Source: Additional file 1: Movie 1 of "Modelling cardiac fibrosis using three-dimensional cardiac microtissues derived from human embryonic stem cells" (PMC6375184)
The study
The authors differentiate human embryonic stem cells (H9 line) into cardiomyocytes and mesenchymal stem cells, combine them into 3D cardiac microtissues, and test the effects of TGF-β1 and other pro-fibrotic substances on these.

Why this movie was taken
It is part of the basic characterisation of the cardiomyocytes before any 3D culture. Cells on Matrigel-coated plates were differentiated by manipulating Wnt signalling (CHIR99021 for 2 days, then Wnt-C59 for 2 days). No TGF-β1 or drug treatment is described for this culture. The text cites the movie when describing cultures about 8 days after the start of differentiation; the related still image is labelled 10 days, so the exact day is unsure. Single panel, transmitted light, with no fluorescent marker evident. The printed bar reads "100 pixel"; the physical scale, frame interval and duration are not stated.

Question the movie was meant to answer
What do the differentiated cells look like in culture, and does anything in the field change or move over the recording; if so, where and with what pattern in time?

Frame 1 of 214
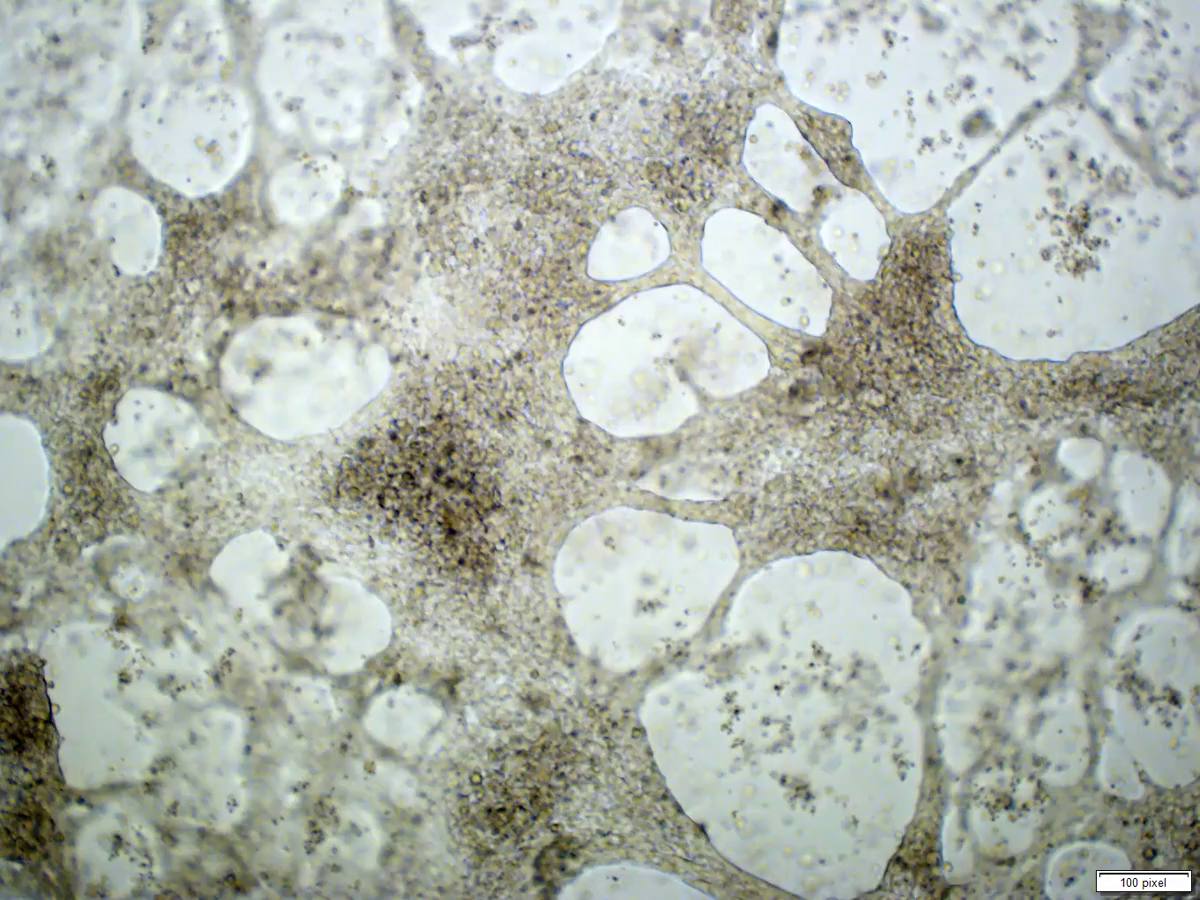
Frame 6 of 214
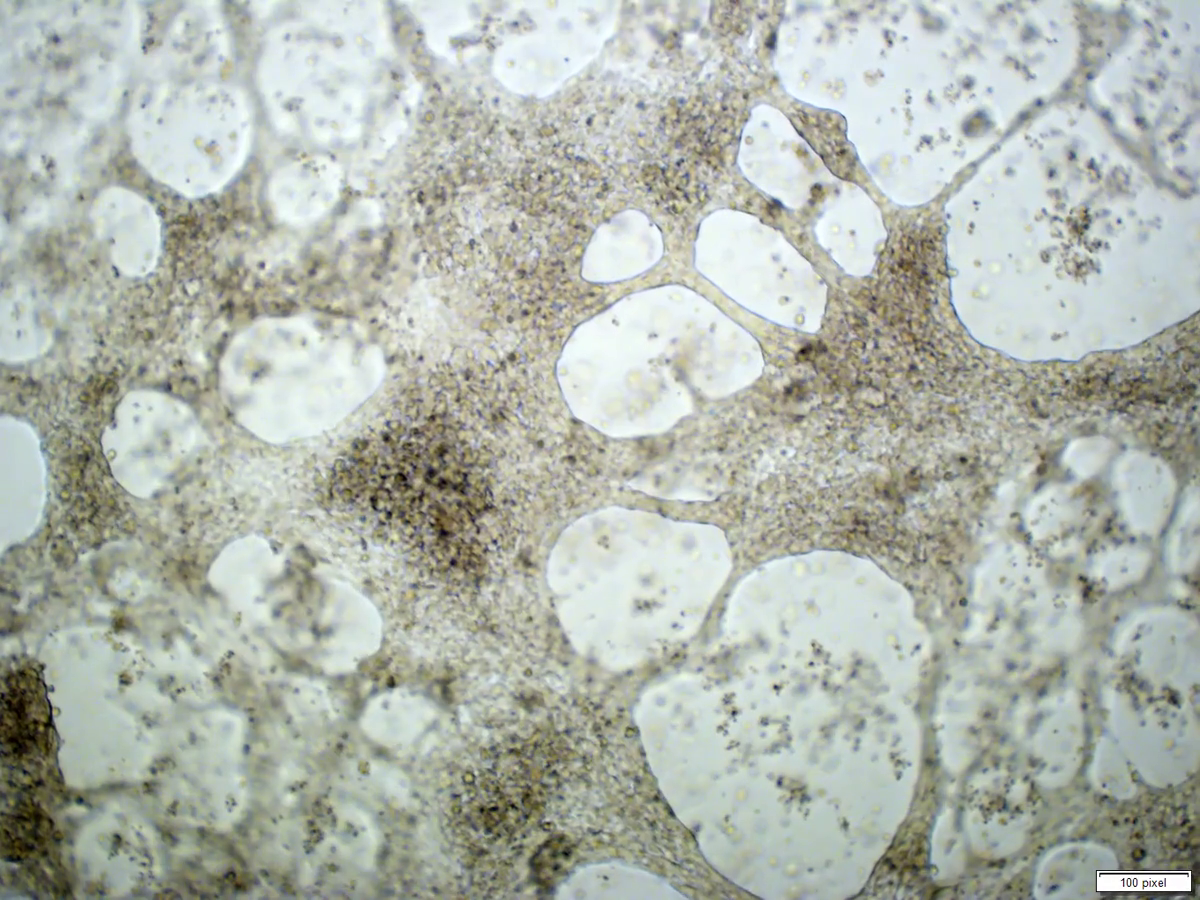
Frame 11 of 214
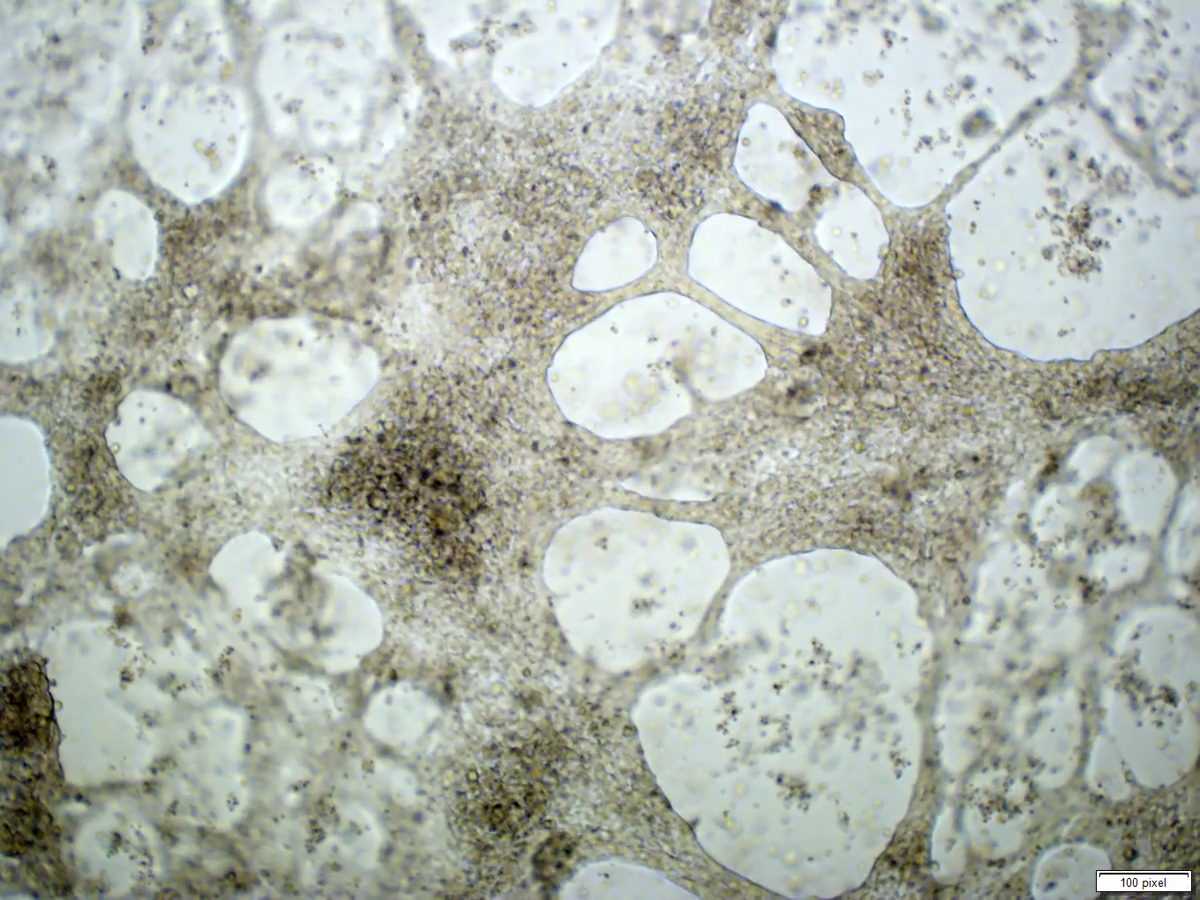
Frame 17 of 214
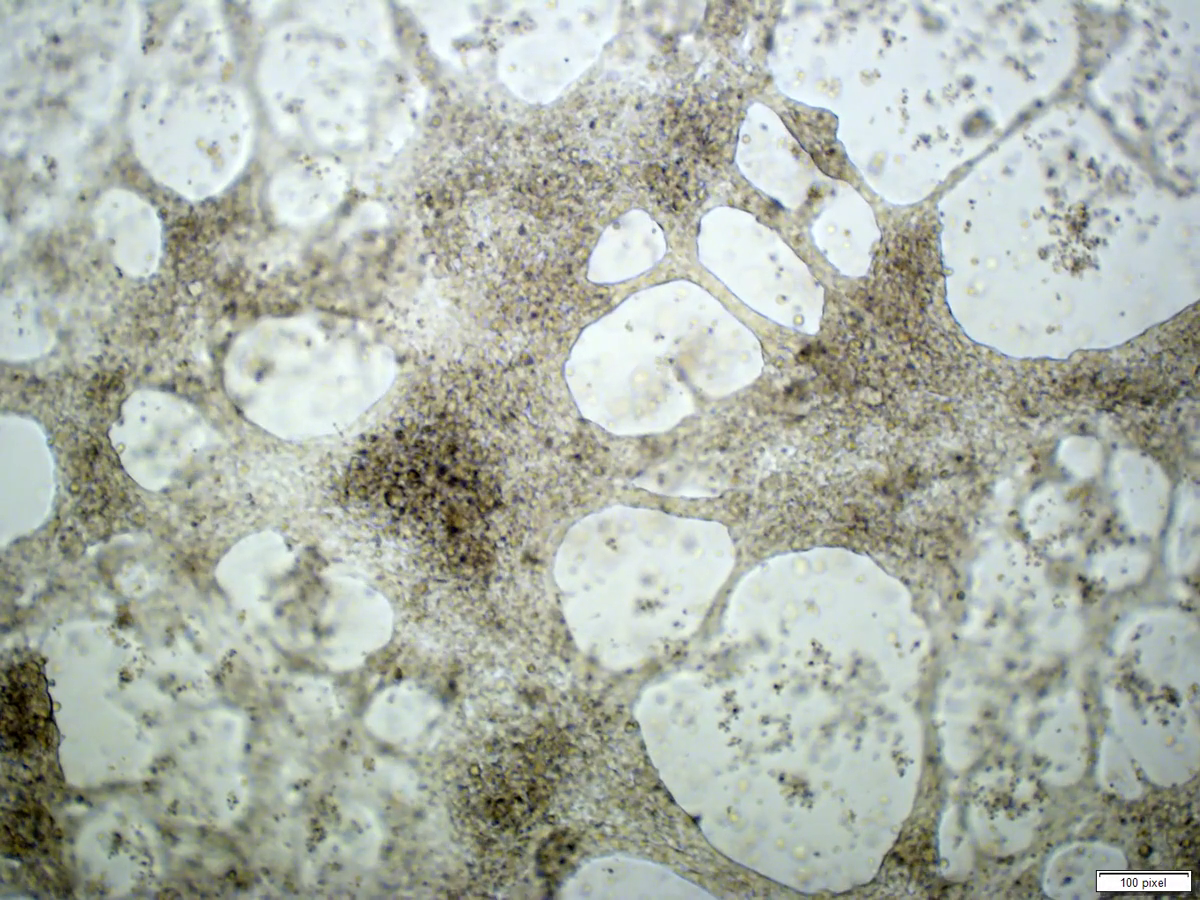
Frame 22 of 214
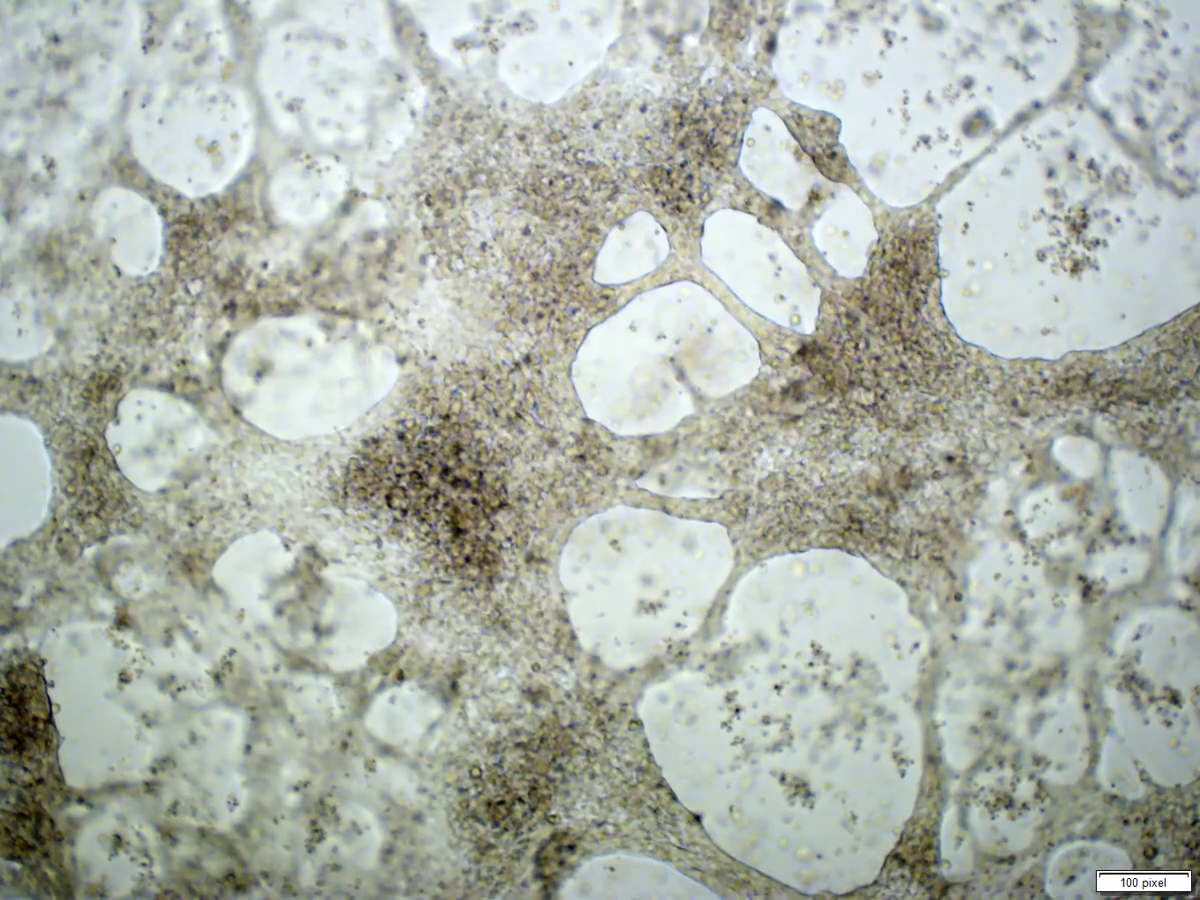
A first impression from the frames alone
The right side may keep a steady clock of about 20 frames while the mound side slips behind and is reset once, with no beat dropped. Seen: the far rim peaks near frames 9, 28, 49 and 68-69, about 20 frames apart. The mound peaks near 9, 31, 51 and 71, so its lag grows. The lag vanishes at the 106-107 beat, then grows to about five frames by 193. Inference: extending the right-side rhythm gives peaks near 88, 108, 128, 148, 168 and 188. These lie close to the observed 106-107, to the near-match around 130, to 146, and to a five-frame lead at 193. The 'early' beat may therefore be early only for the mound, as if the right side recaptured it. One beat per side throughout argues against a Wenckebach-type dropped beat. It fits two weakly coupled pacemaking regions with slightly different periods, or a growing delay that abruptly shortens. The right-side peaks near 88, 168 and 188 are extrapolated or derived from the lead, not separately established here.

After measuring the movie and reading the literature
Heart-cell sheet skips a beat after growing delay
In one sheet of stem-cell-derived heart cells, the border beat all eleven times while the centre answered with a delay that tended to grow, missed one of ten beats, and then answered promptly again.

Limits come first. This is one movie with one clear dropped beat in ten complete beats. Contraction onset was not timed, the mechanism is untested without voltage or calcium, and the eleventh beat is cut off by the end.

The first reader proposed that the right side keeps a steady clock while the central mound slips behind and is reset once without losing a beat. The slipping and the reset are there; the lack of a dropped beat is not.

The file seems to have lost about one source frame in six (steps 1.86x normal), so times below are corrected. Displacement mixes a region's own contraction with pulling by neighbours, so I measured local shortening rate.

Three border sites, left, lower left and lower right, shorten on 11 of 11 beats. On beat 5, near frames 86-92, eight of eight central and arm sites fall to 0.11-0.31 of normal while the border stays at 1.1-1.2. Then 41% of moving blocks fail together, against at most 6% on any other complete beat. Brightness, which needs no motion tracking, shows the same missing beat; a landmark-distance score did not show it cleanly. The arm on the right also fails, so the reader's steady right-hand clock is secure only at the lower-right corner; the rim peak at frames 89-90 may be passive.

Against the left and lower-right sites, the mound trails by -0.3, 1.2, 2.0 and 2.3 frames, misses, then trails by 0.0, 0.5, 1.3, 1.7 and 4.3. With left or lower-left alone as reference the trend is upward but not at every step. The 'early' beat at 106-107 is the first conducted beat after a pause.

Growing delay, a missed response and prompt recovery is the Wenckebach sequence; I put it at about 60%. Delay was longest when an input came soon after the previous mound beat. Against it, the missed input at 21.4 frames is barely earlier than conducted ones at 21.5 and 21.7, and the later increments grow, which is atypical. A slowly recovering centre (20%) or two weakly coupled pacemakers (10%) remain. The bottom region also missed beat 3, so block may be more widespread.

Four spheroid movies cannot test this. The paper passages and Fig. 1 call the culture synchronous and plot no timing. The nearest opened work maps spread in such sheets (PMC5339708) and delay fluctuation in networks (PMC7765075), with no dropped beat in the passages read. Wenckebach beating is long known, so this is a new case of a known kind. Next: voltage or calcium imaging over minutes, paced at several rates.

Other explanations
1. Recovery-limited failure of a slowly recovering centre without true Wenckebach conduction. The missed input is marginally the earliest (21.4 v 21.5) and border intervals vary, which fits; the lag trend within each run is less expected. About 20%.
2. Two weakly coupled pacemakers (first reader). It normally gives the mound a beat every cycle; the mound has none between corrected 82.9 and 126.1. A slower mound oscillator skipping one cycle remains possible. About 10%.
3. Excitation arrives but contraction fails (calcium or mechanical alternans). Normal beats before and after count against it; only voltage or calcium could exclude it. About 5%.
4. Tug-of-war hiding a mound contraction. Local shortening rate and brightness also lose the beat, but the landmark-distance score was ambiguous. About 4%.
5. Frame loss. It shifts all sites together by at most about a frame and cannot delete a beat in one region. About 1%.

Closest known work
Nearest opened:
- PMC5339708 (opened at passages): MEA activation maps of 2D hESC-CM sheets, with pacemaker site and conduction velocity. Same: spontaneous spread through such a sheet. Different: the passages read report no growing delay or dropped beat.
- PMC7765075 (opened at passages): conduction-time fluctuation in lined-up hESC-CM networks, with quinidine. Same: beat-to-beat conduction delay. Different: delay reported independent of beat interval, no dropped beat in the passages read.
Not opened, title and abstract opening only:
- PMC11604727: Luciani-Wenckebach group beating, first shown in isolated frog heart in 1873.
- PMC5805275 and PMC7511828: contraction-video tool; motion vectors with field potentials in hiPSC-CM sheets.
- PMC4452796 and PMC9541716: unstable spontaneous activity in rodent cultures.
Ten searches found no paper reporting Wenckebach-type block in an untreated hESC-CM sheet; they match titles and abstracts only. Wenckebach-type block in cultured heart cells is established knowledge. Left as new: one instance in this cell type, read from bright-field video.

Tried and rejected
- Motion-interpolated frames, suspected from 5-frame jumps: rejected for missing frames (no 5-frame texture blocks; near-double steps).
- Registration to one frame: unreliable for the far right arm after about frame 165; replaced by frame-to-frame strain rate.
- Landmark-pair distance at beat 5: ambiguous.
- A second central drop at beat 11: truncated by the movie end, not claimed.
- Right-side entry specific to the post-pause beats: dropped, because early outer-arm shortening also occurs on beats 1, 2 and 8.
- 'Right side fully keeps the clock': narrowed to the SE corner, because arm shortening fails on beat 5.
- Spheroid movies as replicates: not comparable.

